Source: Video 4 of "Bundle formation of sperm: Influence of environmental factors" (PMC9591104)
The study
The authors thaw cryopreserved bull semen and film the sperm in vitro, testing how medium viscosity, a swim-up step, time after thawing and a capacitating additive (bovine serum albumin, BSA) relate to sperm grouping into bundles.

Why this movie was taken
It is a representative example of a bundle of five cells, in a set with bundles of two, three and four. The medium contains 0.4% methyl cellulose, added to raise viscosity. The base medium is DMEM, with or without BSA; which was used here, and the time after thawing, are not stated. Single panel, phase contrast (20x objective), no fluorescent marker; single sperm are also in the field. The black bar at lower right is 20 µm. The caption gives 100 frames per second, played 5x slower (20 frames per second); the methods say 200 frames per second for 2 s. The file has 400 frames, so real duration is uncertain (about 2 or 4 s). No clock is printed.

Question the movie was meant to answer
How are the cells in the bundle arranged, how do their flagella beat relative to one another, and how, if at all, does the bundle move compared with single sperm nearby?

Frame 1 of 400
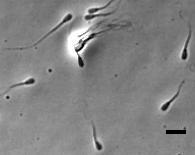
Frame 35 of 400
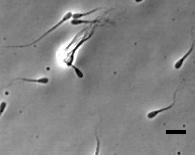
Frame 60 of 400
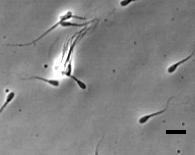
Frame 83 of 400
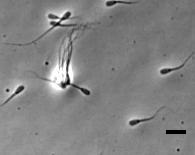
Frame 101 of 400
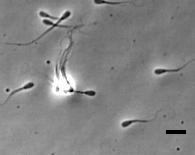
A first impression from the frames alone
A bundle member slides out through a slipping grip along its midpiece and tail, then releases after pointing backward. Seen: the cell stays connected while the distance from its head centre to the cluster grows (about 12 µm at first, about 20 µm by frame 101, about 30 µm near frame 160). It swings from roughly forward, through perpendicular, to backward. Its head creeps at about half free pace, then takes up free swimming pace near frames 165-170, and its tail later clears the halo. Inference: the cell is held by a frictional or sliding contact around midpiece and tail, not a fixed head-to-head bond. A swimmer could therefore work itself loose by its own beat once misaligned. The background describes bundles by number and medium, not by how members leave. This is one event, so the cause is not established.

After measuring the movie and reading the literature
A sperm slides tail-first out of a bundle
In one filmed case, a bull sperm caught at the front of a clump was dragged along, gradually pulled more of its tail free, and swam at its normal pace only once it was nearly loose.

This is one cell in one movie. The tests that would settle the cause, depth-resolved or labelled imaging of the contact and many departures, cannot be run on these files.

At the front of a five-cell bull sperm bundle, one cell sticks out head-first and over 200 frames comes free. The first reader saw this correctly. The exposed part is about 13 µm for frames 1-40, reaches about 19.5 µm by frame 81, pauses to about 110, and lengthens to about 33 µm by 161-170. The tail is clear by about frame 206. Two pauses, and a contact that is ambiguous after frame 145, argue against calling it a smooth slide.

It was probably held. Early on it travels up to 47° away from where its head points, carried with the bundle; free cells stay within 17°. Its speed is 0.26-0.28 µm per frame at 81-160 and 0.43 once loose, though the slowest free cell is not much faster than the held value. Controls are mixed: one sperm seems to cross the same cluster at about 0.48 µm per frame, but another, if correctly identified, averaged about 0.36. A lone cell touching a bundle in Video 2 kept its pace.

While held, its head flicked five times at 19-22 frame intervals, then irregularly; afterwards the interval was 8.7 frames, like free cells at 7.9-8.7. This looks like a reversible change of beat, but the cluster itself rocks at 18-19 frames in that period, so the head may be rocked passively.

The interpretation is half supported. The contact moves along the cell, and late withdrawal is close to the head's own speed, so it largely swims out. A frictional grip is inference; entanglement, adhesion and viscous drag all fit. Release by misalignment is not supported: lengthening starts near frame 35-40, and the cell turns in the same sense before and after. Another sperm reaches the contact at frames 80-92 and may have helped.

Sampled frames of three other movies show no departure. The source text, Figs 1, 3, 4 and the supplement text describe none; Figs 2 and 5 were not opened. The nearest opened papers report bull sperm leaving unattached clusters, and one says detachment is little understood. What remains new is the withdrawal record of a single cell. The literature search was short, so absence in print is not established. Frame rate is uncertain; ratios do not depend on it.

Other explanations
1. Never attached, only swimming across the cluster: about 12%. Against: carried up to 47° off axis, slowed relative to its own later speed. For: it keeps turning in the same sense after release, and a second passer may also have been slowed.
2. Fixed contact then abrupt break: about 8%. Against: about 20 µm of growth before free pace returns. For: two near-plateaus, so sudden partial slips or changes of holding point remain possible.
3. Tilt or halo change mimicking lengthening: about 10%, mainly for the early 13 to 19 µm. It cannot explain the tail later coming out entirely.
4. Dislodged by another sperm whose head reached the contact at frames 80-92: contributor possible. Strong flicks end at frame 92; lengthening began earlier.
5. Snagged passer rather than an original bundle member: not distinguishable, as the movie starts with the cell already projecting.
6. For the slow head flicks: passive rocking with the cluster, which has an 18-19 frame component in the same period. At least as likely as a changed beat of the cell itself.

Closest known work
Nearest opened: PMC9535079 (passages) and PMC5466690 (passages). Bull sperm leave and join clusters in viscoelastic fluid. Same: species, leaving a group. Different: those cells are stated not to be physically attached, and no tail withdrawal is described in the passages read.
PMC7463926 (opened, passages): bovine head-to-head agglutination; says detachment is little understood and cites hyperactivation breaking hamster agglutinates. No single-cell kinematics in the passages read.
PMC13031697 (opened, passages): separates head-bonded bovine bundles from unattached groups; the work it cites on single-to-paired transition was not opened.
PMC9338266 (opened, passages): dissociation of chicken sperm bundles in general.
Not opened, abstract in search only: PMC9019019, hyperactivation releases pig sperm from oviduct glycans; PMC4354980, transient attachments in mouse sperm.
Left as new: the frame-by-frame withdrawal of one cell held along its midpiece and tail.

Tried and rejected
Halo threshold as exposed length: unstable as the halo brightens. Apex tracking before about frame 25: mislocked. Whole-bundle tail sway: too noisy; bundle-frame spectrum is mixed, with peaks near 9-11 frames and slow power at 15-30. Slip locked to each flick: transient bumps at frames 9, 52 and 92 leave no clear net gain and may be tracing error. Second departure (cell emerging at frames 203-222): plausibly a passer that entered at about frame 80, identity unproven, not counted. Plateau at 19.5 µm as the end of the midpiece: matches general bull sperm size, not shown. Misalignment causing release: not supported.

